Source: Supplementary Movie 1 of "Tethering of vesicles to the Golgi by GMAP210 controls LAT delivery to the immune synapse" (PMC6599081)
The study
The authors study vesicle traffic in human T cells at the immune synapse, the contact a T cell forms with an antigen-presenting cell. They ask whether GMAP210, a long coiled-coil golgin anchored at the cis-Golgi and known to capture vesicles, has a part in the traffic of LAT, a transmembrane signalling adaptor found at the plasma membrane and in intracellular vesicles.

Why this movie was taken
To follow both proteins live in the same cell. Jurkat T cells co-expressing LAT-mCherry and GMAP210-GFP were seeded on coverslips coated with anti-CD3ε and anti-CD28 antibodies, which mimic synapse formation. Imaging is by TIRF at 37 °C, so mainly fluorescence close to the coverslip is seen. Three panels: left LAT-mCherry (grey), middle GMAP210-GFP (grey, labelled GMAP-GFP), right merge (LAT red, GMAP210 green, overlap yellow). One image every 3 s; the printed clock runs from 0 to 1200 s. Scale bar 5 µm. No control condition is shown.

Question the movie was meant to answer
How do the LAT and GMAP210 signals near the activating surface behave over time, and how do they relate to each other in position, timing and movement?

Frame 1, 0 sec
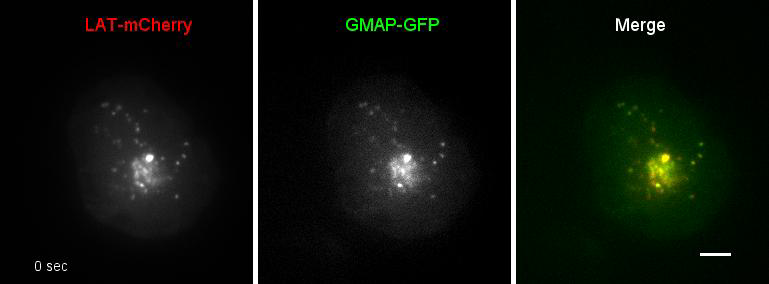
This Jurkat T cell has already spread on antibodies that engage CD3ε and CD28, with a footprint over 20 µm across, so time zero is the start of recording and not first contact. Triggered T-cell receptors normally activate ZAP-70, which phosphorylates LAT so that it can assemble signalling complexes. LAT reaches the synapse both from the plasma membrane and from intracellular vesicles, while T cells typically turn their centrosome and Golgi toward the contact. GMAP210 is anchored at the cis-Golgi and its long coiled coil reaches out to tether vesicles. The movie probes whether it accompanies or captures LAT carriers near the synapse.

At this moment most LAT and GMAP210 share a compact cluster about 5 µm wide. This is probably the Golgi region with surrounding vesicles, and its visibility in TIRF suggests it already lies close to the contact. Both proteins also mark small peripheral puncta, some strung out in a line as if along a microtubule, although no track is labelled. The LAT-to-GMAP210 ratio varies between puncta, so the compartments may not be identical. GMAP210 this far from the cluster is notable for a Golgi golgin: these could be vesicles or Golgi fragments, and overexpression or channel bleed-through could contribute. LAT over the rest of the footprint is faint.

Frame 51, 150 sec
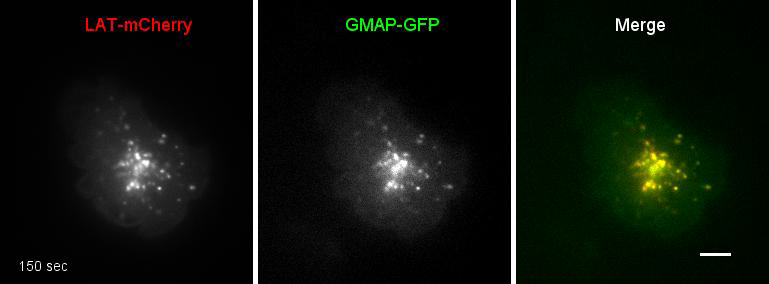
The Golgi-centred membrane system remodels within tens of seconds, and LAT and GMAP210 change together. The shared cluster loosens, becomes compact again by about 75 s, then extends a second lobe. By 150 s it is a knot of bright puncta with others scattered around it. Meanwhile the distant string of puncta is lost and more puncta lie near the cluster, especially on the side facing the nearer cell margin. Motor-driven transport on microtubules converging at the centrosome probably explains this, but inward travel cannot be separated from puncta leaving the TIRF zone.

Most puncta carry both proteins at each moment, as expected if GMAP210 rides on or stays tethered to LAT-containing membranes; bleed-through remains possible, although the LAT-to-GMAP210 ratio still varies. The brighter centre could mean clustering or Golgi membranes moving closer to the contact.

The cell edge also remodels, becoming lobed and drawing in along one flank, probably through actin turnover. LAT across the footprint remains faint, so no clear surface build-up is visible.

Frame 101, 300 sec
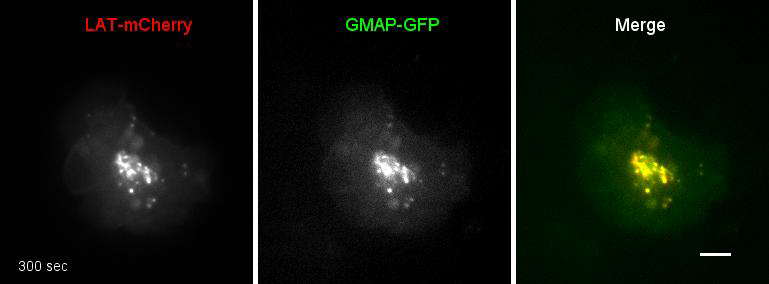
The LAT- and GMAP210-bearing membranes stay gathered at the Golgi region while their internal arrangement keeps changing. The knot tightens by about 200 s, opens into a curved, ring-like form with a separate lower lobe near 225 s, sends short extensions sideways by 276 s, and ends as an elongated cluster. Both proteins follow each rearrangement with no visible lag, which fits shared or tethered membranes carried by microtubule motors, but does not show that GMAP210 captures LAT vesicles.

Fewer peripheral puncta remain at 300 s, although some appeared near the cell margin around 225 s, so the loss is not a steady inward flow. From about 174 s several carriers broaden into hazy discs, and at 216–231 s into rings 1.5–2 µm across, as objects well above the focal plane do. The signal is therefore not confined to membranes touching the contact, and movement away from it likely explains part of the loss. The core also brightens while fine detail softens, so it may be seen from a slightly higher plane rather than gaining membrane. Hazy carriers hold both proteins and are on the whole no richer in LAT than sharp ones. Small offsets between the two signals could reflect movement between exposures. LAT across the footprint still shows no clear build-up.

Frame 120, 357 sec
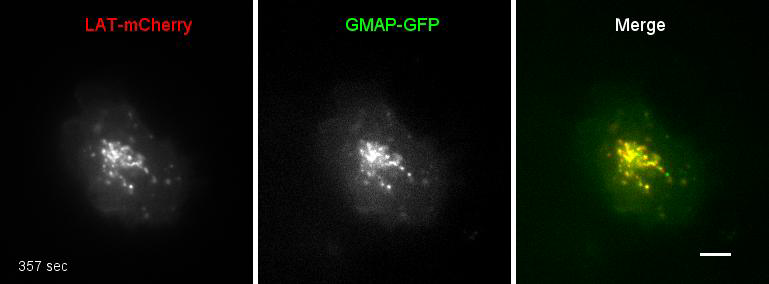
The Golgi region is repeatedly putting out short-lived extensions rather than simply gathering its membranes. Toward the retracting flank, LAT and GMAP210 together mark a thin beaded arm at 318 s. From 321 to 333 s a bright carrier holds nearly the same place just beyond the core, round at 327 s and stretched back toward the cluster at 330 s, as if held on a track or joined by a tubule. It is gone by 336 s, when several dimmer puncta lie between the core and the margin. A new string then grows along nearly the same path and is longest at 351–357 s. Such reuse of one direction suggests a microtubule bundle; vesicular LAT is known to travel on microtubules beneath activated T-cell surfaces (PMC5964120). Outward and inward trips cannot be told apart here. Puncta also reappear near that margin, hazy at about 330 s and sharp by 336 s, so peripheral carriers come and go.

Along the string, LAT and GMAP210 signals are slightly offset. Fast movement between exposures could explain this, as could separate neighbouring compartments, so it does not show capture.

The cell meanwhile withdraws that flank by about 4 µm, and the cluster shifts 2–3 µm away from it, probably carried along by cytoskeletal contraction. LAT still shows no obvious surface build-up.

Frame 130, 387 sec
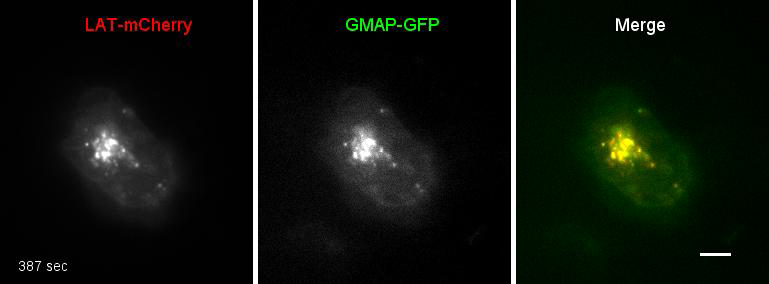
The Golgi region disperses its carriers briefly, then the view of them is lost, so the compact core at 387 s is not good evidence of fast gathering. By 363–366 s puncta are scattered more widely through the footprint, and by 372 s several line a faint curved rim on the far side, inside the lobed cell margin. One bright punctum carrying both proteins stays on this rim through 381 s. By 387 s most peripheral puncta are gone and the core is brighter and more compact, with a short beaded string still along the earlier path.

The whole cell changes with it. After 384 s fine detail softens, the thin lobed margin blurs away and a smooth oval outlined by the rim comes into view. The oval was already there inside the footprint, so it is not the product of sudden contraction. Either the imaged plane has moved higher in the cell or the margin has lifted off the coat. The rim may be the nuclear border or the edge of the thick cell body. A higher plane would also brighten the Golgi and hide carriers lying at the contact, although inward transport of some of them remains possible.

LAT and GMAP210 are offset mostly on puncta along the changing string, whereas the slow punctum on the rim overlaps closely. This favours movement between exposures over separate compartments, so the two proteins probably travel together, without showing capture. LAT still shows no clear surface build-up.

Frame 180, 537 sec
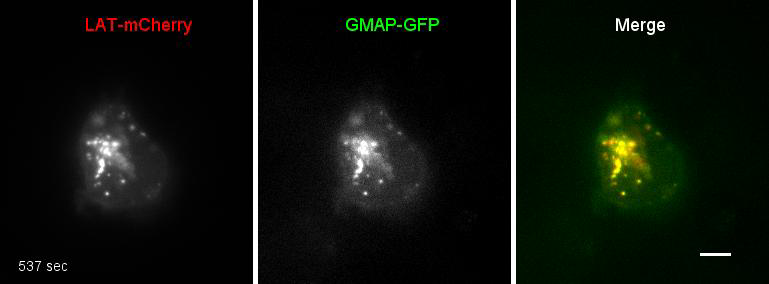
The Golgi-centred compartment keeps cycling between compact and extended forms, without a lasting one-way gathering. LAT- and GMAP210-bearing puncta line the rim of the dim oval at 411 s, and several give way to broad, hazy spots by 438 s, probably deeper compartments. The core then buds a second lobe with small puncta strung beyond it (462 s), forms an arch (486 s), tightens with a tail along the earlier path (513 s), and opens again by 537 s. One sharp, beaded arm several µm long now takes a new direction, so outgrowth is not confined to one presumed microtubule bundle. The older direction holds a hazier arm, perhaps lying higher above the contact.

LAT and GMAP210 share these rearrangements. The LAT-to-GMAP210 ratio differs between single puncta, but neither the hazy carriers nor those near the margin are LAT-richer as a group. This supports physically linked or shared membranes, with no clear second class, and still does not show capture.

The lobed margin is visible again from about 400 s and keeps changing shape, so the edge is still attached and active. The cell nevertheless shortens, from about 24 to 19 µm by the end of the interval, probably through contraction, although part of the margin may simply lie out of focus. LAT shows no clear surface build-up.

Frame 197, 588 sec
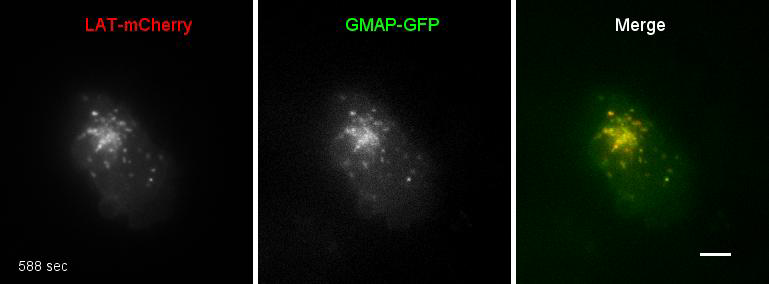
The Golgi-centred compartment gives up its long arm and places a new group of carriers on another side of the cell. The sharp arm is gone by 540 s, and the core breaks into separate puncta by 555 s. Hazy carriers bearing LAT and GMAP210 lie just beside the core at 546–552 s, four sharp ones stand well away from it at 555 s, and by 567–570 s others fill the gap to make a loose string. An outward run at about 1 µm/s would explain the first step and suits motor transport on microtubules. Carriers sinking into focus at the contact would also explain it, so the direction remains open. The group thins by 588 s, leaving one punctum bright in GMAP210 beside others relatively richer in LAT, which suggests uneven composition or small movements between exposures.

The cell meanwhile shows more of its faint lobed margin, lengthening by roughly 3–5 µm, and the core dims by about a quarter to a third in both channels. Renewed actin-driven spreading is likely. However, puncta sharpen over the same seconds, so the imaged plane may also have moved nearer the contact and away from the Golgi; dispersal and bleaching could add to the dimming. LAT remains faint in the newly visible region.

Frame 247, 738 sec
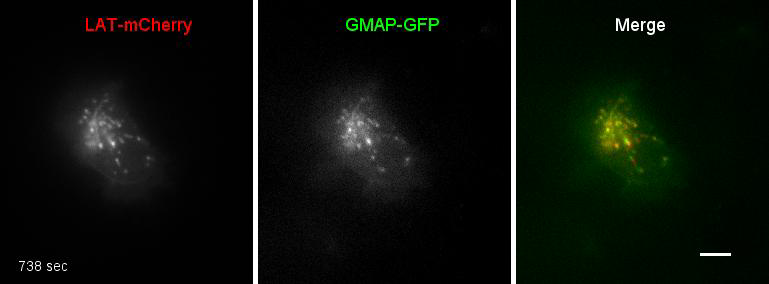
The Golgi-centred compartment shifts from a compact mass to a radial array, with carriers still occupying the same side of the cell. At 612 s the core is tight, with a few distant puncta carrying both LAT and GMAP210. By 639 s it has broken into puncta, and an elongated carrier about 2 µm long lies far out, with LAT at its outer end and GMAP210 at its inner end. Three seconds later a similar element lies about 2.5 µm closer to the core, and by 645 s it is gone. The offset thus points the way the carrier probably ran, as it would if GMAP210 were exposed slightly later. Short arms radiate from the core at 663 s, and by 687 s most distant puncta lie nearer to it. At 738 s thin streaks and puncta fan outward again, consistent with microtubules converging on a centrosome nearby.

Some streaks at 738 s are strong in LAT with little matching GMAP210. Motion between exposures is the simpler reading, but LAT-rich tubules remain possible. A faint LAT line outlines a dim oval, perhaps the nucleus. Some puncta follow its rim, but others lie within its outline, probably passing beneath it.

The cell withdraws its far end by about 3–4 µm while extending a faint protrusion beside the core, so its footprint shifts. LAT shows no clear surface build-up.

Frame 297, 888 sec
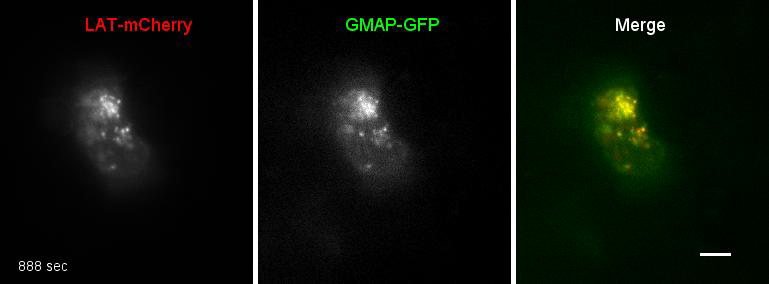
The Golgi-centred compartment moves about 4 µm toward one end of the cell and recompacts there, while its carriers are redistributed over and around the probable nucleus. The radial array first disperses, with puncta spread toward the far end at 762 s, then tightens with short arms by 789 s. Carriers bearing LAT and GMAP210 line one flank at 813 s, and by 837 s a few bright puncta remain there beside a lacy core. From 846 to 858 s one bright carrier creeps outward across the middle of the dim oval, and at 864 s others sit near its distal rim. If the oval is the nucleus, carriers run beneath it as well as around it.

At 888 s the core is dense, with a separate, somewhat LAT-richer group beside a newly indented flank. The nearby cell end moves much less than the core, so the core really changes place within the cell. Contraction or nuclear displacement could push the Golgi this way, and centrosome movement could pull it. LAT and GMAP210 relocate together, which strengthens the case for shared or tethered membranes. On the outward-moving carrier at 855 s GMAP210 lies ahead of LAT, which fits motion between exposures. LAT again shows no clear surface build-up.

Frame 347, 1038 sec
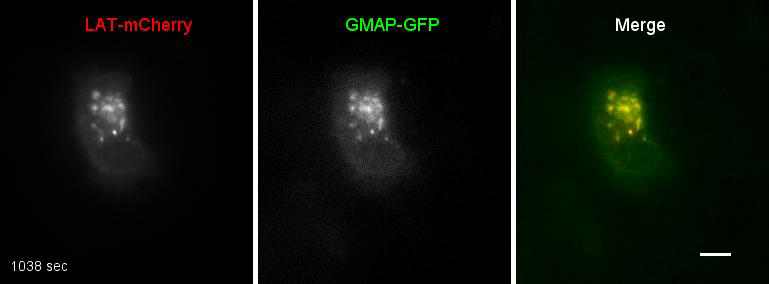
The Golgi-centred compartment now holds its new place at one end of the cell while carriers come and go from the far end in repeated, brief episodes. At 912 s a compact core coexists with many puncta scattered through the distal lobe, some within the oval's outline. By 939 s most puncta lie nearer the core, and at 987 s a few follow the flank around the dim oval. Discrete distal puncta bearing both LAT and GMAP210 are present at 1014 s but gone by 1038 s, either through fast transport or by leaving the TIRF zone. Part of this coming and going is optical: at 924 s the core dims and most distal puncta vanish at once in both channels, then signal returns within seconds, as in a brief lapse of focus or contact.

By 1038 s the core is a cluster of separate puncta, several bordering the oval and some relatively LAT-rich. The close overlap on the distal puncta again favours shared or tethered membranes, without showing capture. The indented flank persists, and LAT still shows no clear surface build-up.

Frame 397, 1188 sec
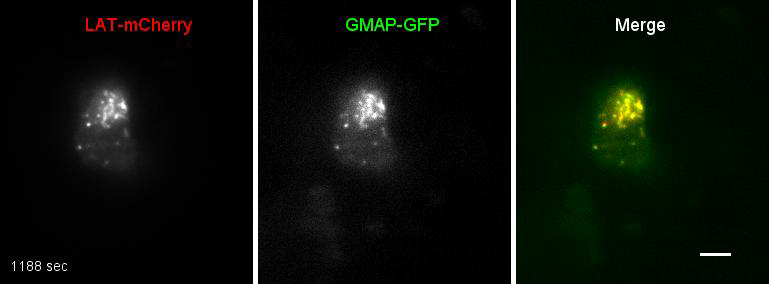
The cell shrinks markedly in this interval, losing about a third of its footprint, while the Golgi-centred compartment stays at the same end and finishes dense and bright after another cycle of dispersal and regrouping. At 1062 s puncta trail along one flank to a bright distal one. By 1089 s the core has loosened, with bright carriers at the cell margin, on the indented flank and in a distal group; at 1095 s short arms fan along that flank. The core is compact again by 1113 s, splits into large round puncta by 1137 s, then condenses by 1164 s. At 1188 s small puncta again edge the distal lobe, so carriers still reach or enter the imaged zone there.

LAT and GMAP210 overlap closely on the bright flank punctum at 1089 s but are offset in the distal group, probably through motion between exposures. The ratio varies between outlying puncta, with no consistent LAT excess.

The cell withdraws its faint protrusion and distal end by about 2–4 µm each, and the indentation becomes shallower. Contraction could crowd the organelles or bring them nearer the contact. Both signals brighten as fine detail softens, so a change in the imaged height probably contributes. LAT shows no clear surface build-up, and the movie supports co-transport more than capture.

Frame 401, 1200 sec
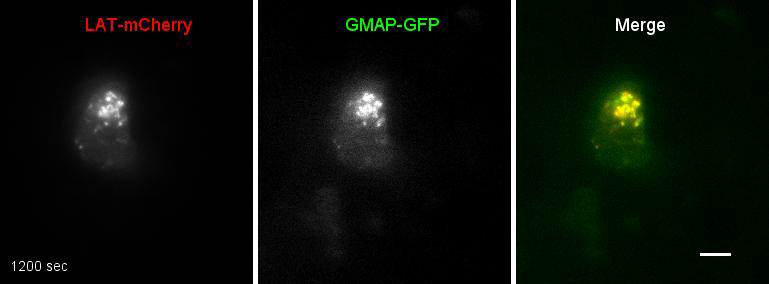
The Golgi-centred compartment ends the recording with one more fast loosening and condensation, showing that its membranes can rearrange within seconds. The dense core of 1188 s has opened by 1191 s into a beaded cluster with a short tail toward the dim oval. The tail persists at 1194 s, is largely gone by 1197 s, and by 1200 s the core is a compact group of larger, rounder puncta, its spread reduced by about a tenth. LAT and GMAP210 follow this together, with no visible lag at 3 s sampling. Swings of this size recur through the movie, so this is another cycle and not a final state.

Most outlying puncta fade over the same 12 s. One on the far flank loses about half its signal without moving more than about 0.2 µm, too fast for the slow bleaching of this recording, which favours retreat from the TIRF zone over inward transport for that carrier. Beside the core, a few faint puncta remain relatively LAT-rich, so composition may vary.

The cell outline barely changes, so contraction is unlikely to drive this step; microtubule motors probably do, though a small change in height could contribute. LAT shows no clear surface build-up to the end. The proteins therefore behave as residents of shared or tethered membranes, but without perturbing GMAP210 the movie cannot show that it captures LAT vesicles.

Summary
On activating antibodies, this Jurkat T cell keeps LAT and GMAP210 mainly in a shared membrane cluster, probably the Golgi region, with mobile puncta around it. LAT is known to reach synapses partly from intracellular vesicles that move on microtubules (PMC5964120), and GMAP210 is known to tether vesicles; whether it tethers these is untested here.

At 0 s the cluster is near the middle of a footprint over 20 µm wide, with distant puncta in strings. It then alternates between compact and extended states: a held carrier and beaded strings at 318–357 s, a new arm at 537 s, distant carriers at 555–588 s and a radial array by 738 s. Microtubule motors probably drive much of this. By 888 s the cluster lies at one end, beside a probable nucleus that carriers both skirt and cross, and cycles continue to 1200 s. The footprint shrinks throughout, to roughly 10 by 14 µm. Its smooth outline at 387 s and its regrowth by 588 s coincide with changes in sharpness, so the imaged height probably shifts too. LAT shows no clear surface build-up.

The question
The movie answers partly. About 84% of sharp peripheral LAT puncta have GMAP210 within 0.5 µm, against 16% expected by chance. The cluster's changes in spread match between the proteins without lag at 3 s sampling (clear at 1191–1200 s), and both shift together by 888 s. Linked puncta steps show no net flow to or from the core beyond what the linking itself produces, and LAT across the footprint stays level. Offsets, as at 639 and 855 s, lie along the direction of motion more often than chance, as expected if LAT is exposed slightly before GMAP210. This supports shared or tethered membranes. It does not show capture, delivery or a need for GMAP210: there is one cell, no control or perturbation, possible bleed-through, and puncta can leave the imaged zone.

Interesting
1. The footprint falls to roughly a quarter of its starting area by 1200 s, and the core ends as large, round puncta. The cell could be disengaging, contracting or suffering light damage. The shrinkage is clear, its cause is not. Compare reduced illumination, non-activating coatings and myosin inhibition, with a membrane marker.

2. GMAP210 marks puncta many micrometres from the core (0, 588 s), unexpected for a cis-Golgi golgin. They could be Golgi fragments, travelling carriers or overexpression artefacts. I am confident of the puncta, unsure of their identity. Tag endogenous GMAP210, stain other cis-Golgi and endosomal markers, and image single-colour controls.

3. Some carriers blur into discs and rings 1.5–2 µm across (216–231 s), so light reaches well above the contact. The core often looks brighter when fine detail is softer, so part of its apparent condensation may be height. Confidence is high for the rings, moderate for their effect. These hazy carriers are not LAT-richer than sharp ones, so ratio differences between single puncta are weak evidence for separate compartments. Use simultaneous two-colour volumetric imaging with Rab markers and a contact marker, and test whether GMAP210 depletion changes carrier number or composition.

